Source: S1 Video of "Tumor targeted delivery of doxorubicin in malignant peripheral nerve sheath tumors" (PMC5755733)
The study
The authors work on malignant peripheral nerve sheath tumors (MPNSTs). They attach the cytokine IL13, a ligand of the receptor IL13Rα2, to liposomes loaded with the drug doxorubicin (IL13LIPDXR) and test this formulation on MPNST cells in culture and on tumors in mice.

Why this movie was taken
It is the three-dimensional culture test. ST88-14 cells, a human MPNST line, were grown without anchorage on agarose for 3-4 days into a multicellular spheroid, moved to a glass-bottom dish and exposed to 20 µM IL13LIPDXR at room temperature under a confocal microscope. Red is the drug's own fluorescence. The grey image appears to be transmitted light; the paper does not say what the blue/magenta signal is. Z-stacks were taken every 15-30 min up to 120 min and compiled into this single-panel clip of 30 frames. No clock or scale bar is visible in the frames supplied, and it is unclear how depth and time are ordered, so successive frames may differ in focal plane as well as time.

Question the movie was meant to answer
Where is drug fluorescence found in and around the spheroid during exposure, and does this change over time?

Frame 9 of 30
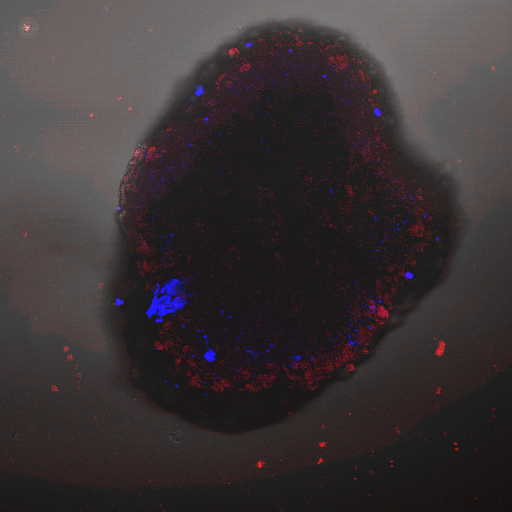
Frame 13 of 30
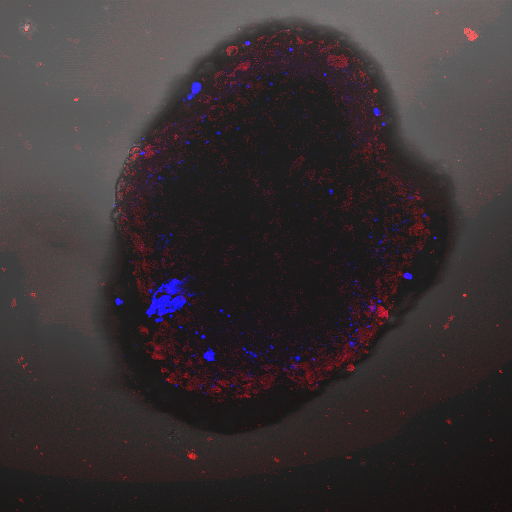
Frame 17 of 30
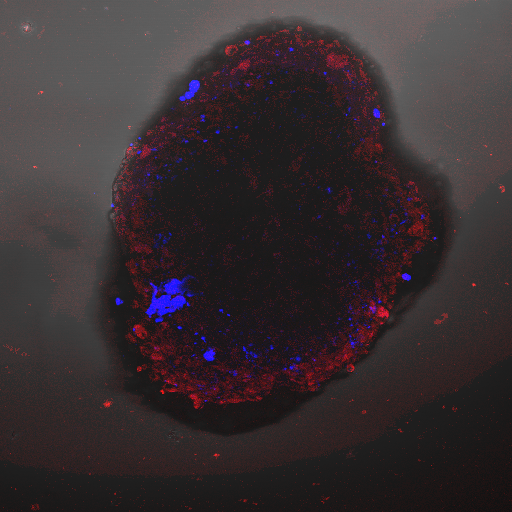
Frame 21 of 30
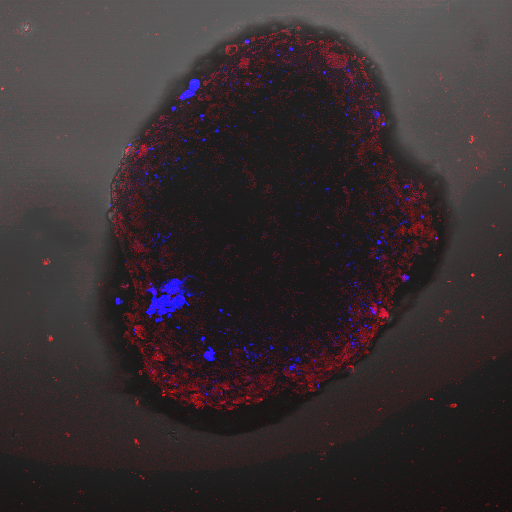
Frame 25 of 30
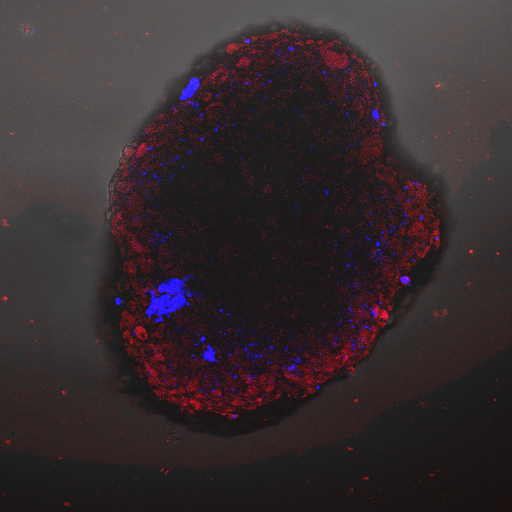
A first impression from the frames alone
A faint graded drug signal strengthens behind the rim. Seen: between the bright outer band and the core, sparse drug grains become a denser weak haze, clearer in frames 21-30 than in 9-13. It has no sharp front. Free doxorubicin that leaked from liposomes could spread as a shallow gradient while intact liposomes stay in the rim. Scattered or out-of-focus light from the brightening rim could create the same profile, and the movie does not separate them.

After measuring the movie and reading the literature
Faint drug signal deepens behind the spheroid rim
During two hours in fluorescent liposomal drug, a faint red signal just inside one tumour spheroid's bright rim grew stronger in 16 of 18 sectors with no sharp front, much as the authors already describe, but this compressed movie cannot show whether it is freed drug, whole liposomes or a change of focal plane.

Whether the haze is freed drug cannot be tested here: the paper's movie has no free-drug, lipid-labelled or sectioned control. What can be tested is whether the haze is real and whether a glow from the rim explains it.

A spheroid bathed in fluorescent liposomal doxorubicin fills first in its outer cells. Behind that rim, in this one spheroid, faint red strengthens in 16 of 18 sectors of a fixed inner band between frames 15-17 and 28-30; two upper sectors fall. Red-positive pixels go from 4.6% to 17.9% in the broad end and 4.8% to 22.7% beside the fan, frames 9 to 30, against 3.6% to 7.5% in the core. The rise is uneven, with only 13 of 21 steps upward in each haze box. Profiles fall smoothly inward.

Its grainy look is partly encoding. The red channel jumps in steps of about 32 levels, so dim continuous signal appears as scattered grains and the core looks darker by contrast. The pattern nevertheless repeats between neighbouring late frames at about 0.7, against 0.12 when displaced.

If smooth scattered light alone caused the increase, local detail in the increment should be random. Increments from independent frame sets instead agree (0.54 and 0.68), and none of 60 simulations with a smooth glow and the same threshold came close. That speaks against glow alone. It does not exclude a changing focal plane: the red outline moves outward, one strip going from 12% to 81%, and the core also shows structured change.

Nor is there a general sign of a second, slower drug population. After undoing the threshold, inner signal rises faster than the rim in 4 of 5 broad-end depths but in 0 of 5 at the top, and decay length grows slightly in the broad end while it shrinks at the top. I judge real drug fluorescence in inner layers most likely (65%), a section change 20%, glow 12%; its carrier is unknown.

The source paper already says that the formulation tends to diffuse towards the core with time, and S2 Fig and Fig 6B show the dim interior. Elsewhere, free doxorubicin reaches deep into spheroids while Doxil stays outside, and cryosection profiles show free agents penetrating further than carriers. What remains new is only the measurement and the encoding caveat.

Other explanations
1) Changed optical section, spheroid shape or projection: about 20% as main cause. For: red edge moves outward; lab strip y 390-405 goes 12.0% (f13) -> 81.1% (f30). Against: haze features stay at zero shift (f22 v f30 r 0.55). Not excluded.
2) Scatter or out-of-focus light from the rim: about 12% as main cause. For: inner signal tracks rim (broad end r 0.92-0.99 across 40-90 px depths) and is stronger beside brighter rim (Spearman 0.64, 18 sectors). Against: increment is structured (0 of 60 smooth-glow simulations). A glow contribution remains possible.
3) Threshold undone by probit: inner-versus-rim curvature is positive at more than 2 standard errors in 4 of 5 broad-end depths, but 0 of 5 top depths, and is negative at 40 px in the whole-spheroid profile. So extra inner rise is local, not a general lag; the rim value is itself palettised and the edge moves.
4) Intact or internalised liposomes versus freed drug: same fluorophore, not separable.
5) Noise or palette alone: rejected as sole cause (repeatable texture; S2 Fig shows a dim inner zone in a red-only rendering), accepted for the grainy look.

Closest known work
Nearest is the source, PMC5755733 (opened): same experiment and same inward-diffusion statement. Left as new: only the measurements and the encoding caveat.
PMC11936199 (opened): U87-MG spheroids; free doxorubicin reaches deep, Doxil signal stays in outer layers. Same contrast, with a free-drug control; fixed samples, untargeted liposome.
PMC8540483 (opened): radial profiles from 20 µm equatorial cryosections; free agents penetrate further than non-responsive carriers. Surrogate dye, breast cancer cells.
PMC4909318 (opened): signal attenuation in confocal stacks of spheroids above 100 µm; relevant to the dark core. No drug.
PMC6431439 (not opened, abstract opening only): real-time doxorubicin penetration in tumours after release from thermosensitive liposomes.

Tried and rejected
Decay length as evidence of an advancing gradient: broad end 19.5 -> 24.1 px, whole spheroid 21.2 -> 21.7, top 25.8 -> 19.8, so no general broadening. Simple rim scaling: indecisive because of thresholding; probit version differs between broad end and top. Edge masks failed at f8-9 and those profiles are not used. The dark-core border of frames 2-7 resembles grey-level palette contours and is not used as biology. Magenta tint such as (47,39,47) may be palette colour (inference).

